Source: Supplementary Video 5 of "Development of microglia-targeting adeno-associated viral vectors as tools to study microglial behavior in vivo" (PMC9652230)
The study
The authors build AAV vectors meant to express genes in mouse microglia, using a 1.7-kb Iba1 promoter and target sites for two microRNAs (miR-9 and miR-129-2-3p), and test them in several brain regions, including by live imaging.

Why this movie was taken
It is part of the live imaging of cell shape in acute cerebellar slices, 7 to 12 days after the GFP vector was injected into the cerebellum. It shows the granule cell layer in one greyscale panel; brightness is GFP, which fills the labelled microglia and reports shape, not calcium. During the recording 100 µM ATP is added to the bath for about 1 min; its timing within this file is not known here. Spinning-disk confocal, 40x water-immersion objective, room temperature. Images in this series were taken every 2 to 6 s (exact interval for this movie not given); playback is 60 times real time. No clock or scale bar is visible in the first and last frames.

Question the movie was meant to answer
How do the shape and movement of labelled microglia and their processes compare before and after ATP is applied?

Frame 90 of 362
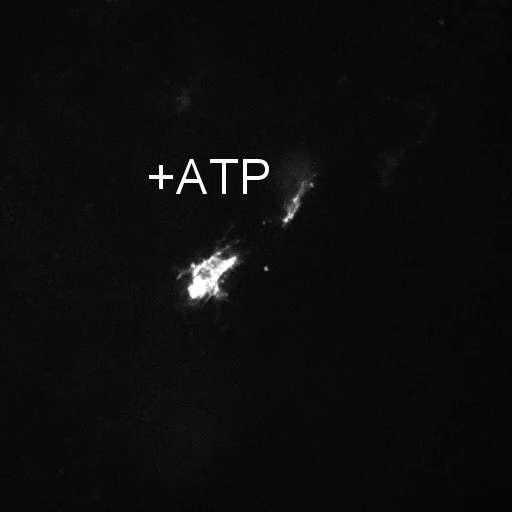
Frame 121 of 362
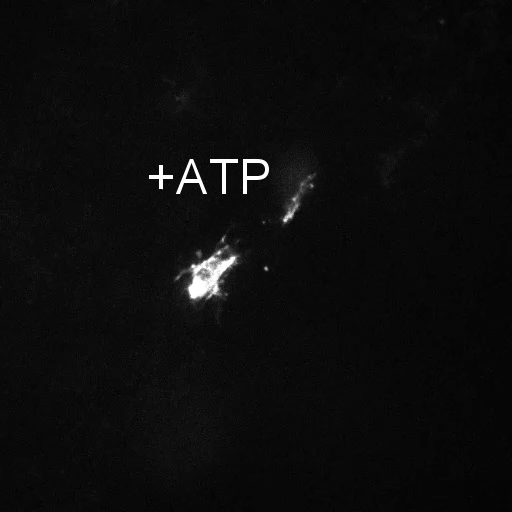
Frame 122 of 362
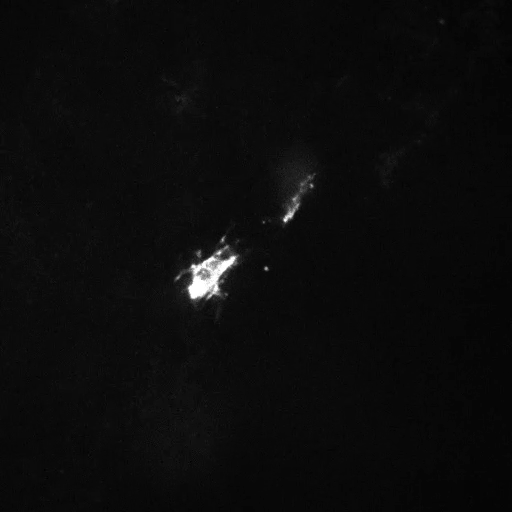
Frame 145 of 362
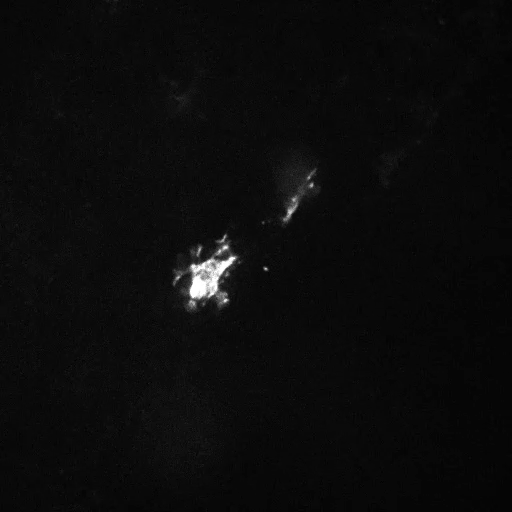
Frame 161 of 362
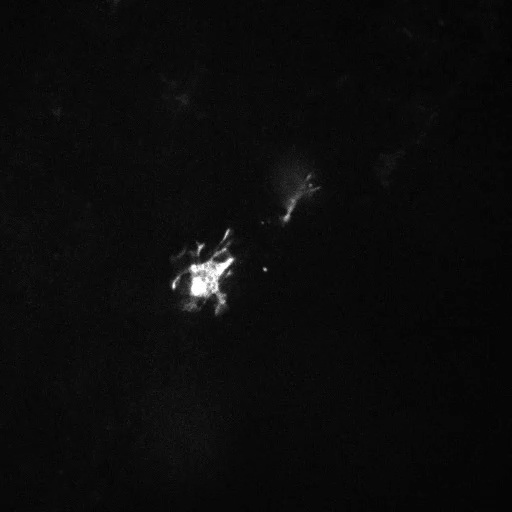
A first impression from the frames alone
Two-step response, with near-synchronous lobes starting only after the ATP label has gone. Existing protrusions grow while the label is still on (by frame 121: upper-flank swelling, thickened upper-end process). The rounded, dim lobes appear only between frames 135 and 145, after the label ends at frame 122, on several sides of the bright cell and at the neighbour's tip. This could be one slow response to ATP. It could also be two signals: an early one to ATP, then one driven by ADP made by ectonucleotidases, or by washout or falling ATP. Cultured microglia ruffle to ADP through P2Y12. The two-signal reading is inference, since GFP reports no signalling.

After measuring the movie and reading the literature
Microglia sprout first, then balloon, after ATP
After a one-minute pulse of ATP one mouse brain immune cell first thickened its existing branches and about 45 seconds later grew rounded lobes much faster; in one other movie, with a three-minute pulse, 2 of 2 cells began to widen while ATP was still marked as present, although one did most of its widening afterwards.

The tests that would settle this (vehicle switch, bath dye, ADP, P2Y12 block) do not exist in these movies. The one natural test, a longer pulse in Video 4, came out mixed.

In Video 5, 1 bright microglial cell answered ATP at two rates. At about 2 s per frame the label covers frames 90-121. New area starts to rise at frame 113-114, as existing processes thicken, and the rate steps up two- to threefold at 136-139, when lobes appear at lower left, lower right and upper left. The neighbour's tip widens more gradually from 127-130. Wide new area was at most 1% of the cell before ATP and 21% by frame 159. Drift, gain and splices do not explain it. But 'only after the label' is too strong: half-rise follows the label at 8 of 8 picked sites, while a first small rise comes under the label at 7 of 8.

Does the end of ATP start the lobes? In Video 4, with a 3 min label confirmed against Fig. 6b, 2 of 2 cells begin to widen before label end: a bulb and ring-like tip in one, a ruffle in the other, with 17% and 12% wide area. Against this, only 1 of 2 cells reached half its later widening by then, the largest sheets came afterwards, latency from pulse start was longer than in Video 5, these cells already moved somewhat before ATP (up to 4% and 6%), and the two-step break was weak. The label is an imperfect clock too: calcium rose 14-34 s after it in 3 applications, which would put the fall of ATP in Video 5 near the lobes' onset. That lag is borrowed from other recordings.

So the end of the label is unlikely to be needed to start widening, though falling ATP may boost it. The simplest account is one slow ATP-started shape change. What is seen is shape and order; cause, receptor and ATP level are untested, and a second signal such as ADP has no positive support here. Rounded ends also occur without ATP in Videos 2 and 3.

The source paper reports motility rising 'with some delay' and Fig. 6b shows this cell with rounded ends, but times neither step. PMC7769883, opened, already states that ATP extends slice microglial processes with bulbous tips through P2Y12. What is left is a timing detail from 1 cell.

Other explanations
1. Washout or falling ATP triggers the lobes: about 12%. For: Video 5 order; 1 of 2 Video 4 cells widens mostly after label end; latency differs between pulse lengths. Against: 2 of 2 Video 4 cells begin before label end. It could still boost widening.
2. Two signals, ATP then ADP or adenosine from ectonucleotidases: about 15%. For: a real rate break in Video 5; bulbous ends in slices are P2Y12-dependent in print. Against: P2Y12 could drive both steps; the break is weak in Video 4 (ratio 1.2-1.9). Not tested by any movie here.
3. Flow or focus change at solution switching: about 5%. For: single-plane view (inference), no vehicle switch. Against: fixed dot and background steady at 136-145, lobes change shape rather than blur.
4. Spontaneous motility: about 3%. Against in Video 5: 1% wide area before ATP. For: basal cells elsewhere make rounded ends, 36%, 10% and 4% wide area in 3 basal fields, and Video 4 cells moved before ATP.

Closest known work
Nearest, opened: PMC7769883 (passages) states that in vivo or in acute slices extracellular ATP extends microglial processes in the form of bulbous end tips via P2Y12, citing Davalos 2005, Haynes 2006, Gyoneva 2013 and Dissing-Olesen 2014. Same: rounded ends on growing processes after ATP. Differs: cortex, focal pipette ATP in its own data; the passages read give no two-rate timing relative to a short bath pulse. Left as new: only the rate step-up 44-50 s after the first rise, in 1 cell.
PMC3026789 (opened, passages): bath ATP (1 mM) enlarges arbors and speeds processes in retinal explants. Differs: retina, tenfold dose, no lobe timing in the passages read.
PMC5783715 (opened, passages): P2Y12 block stops directed motility to ATP but not surveillance. Differs: focal source.
PMC6916289 (P2Y13; found in checks, not opened).
Honda 2001, PMC6762617: tried, not in the open collection.

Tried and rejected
Sector outline area: too coarse, lobes mixed with retraction of fine lower processes. Lowest-threshold automatic onset gave frames 94-98: a few pixels, so break fits were used. Neighbour-tip disc was misplaced (flat), the box of a check is used. Site picking in Video 4 chose sites by gain at frames 160-182 and capped the peak search there, so its half-rises before label end are built in and are not used as evidence. Comparison with basal movies uses other thresholds and more mobile cells, so it shows only that rounded ends occur without ATP. Searches did not return the Dissing-Olesen 2014 primary paper. The earlier wording that label end is excluded as a requirement was narrowed to 2 of 2 cells in 1 movie.

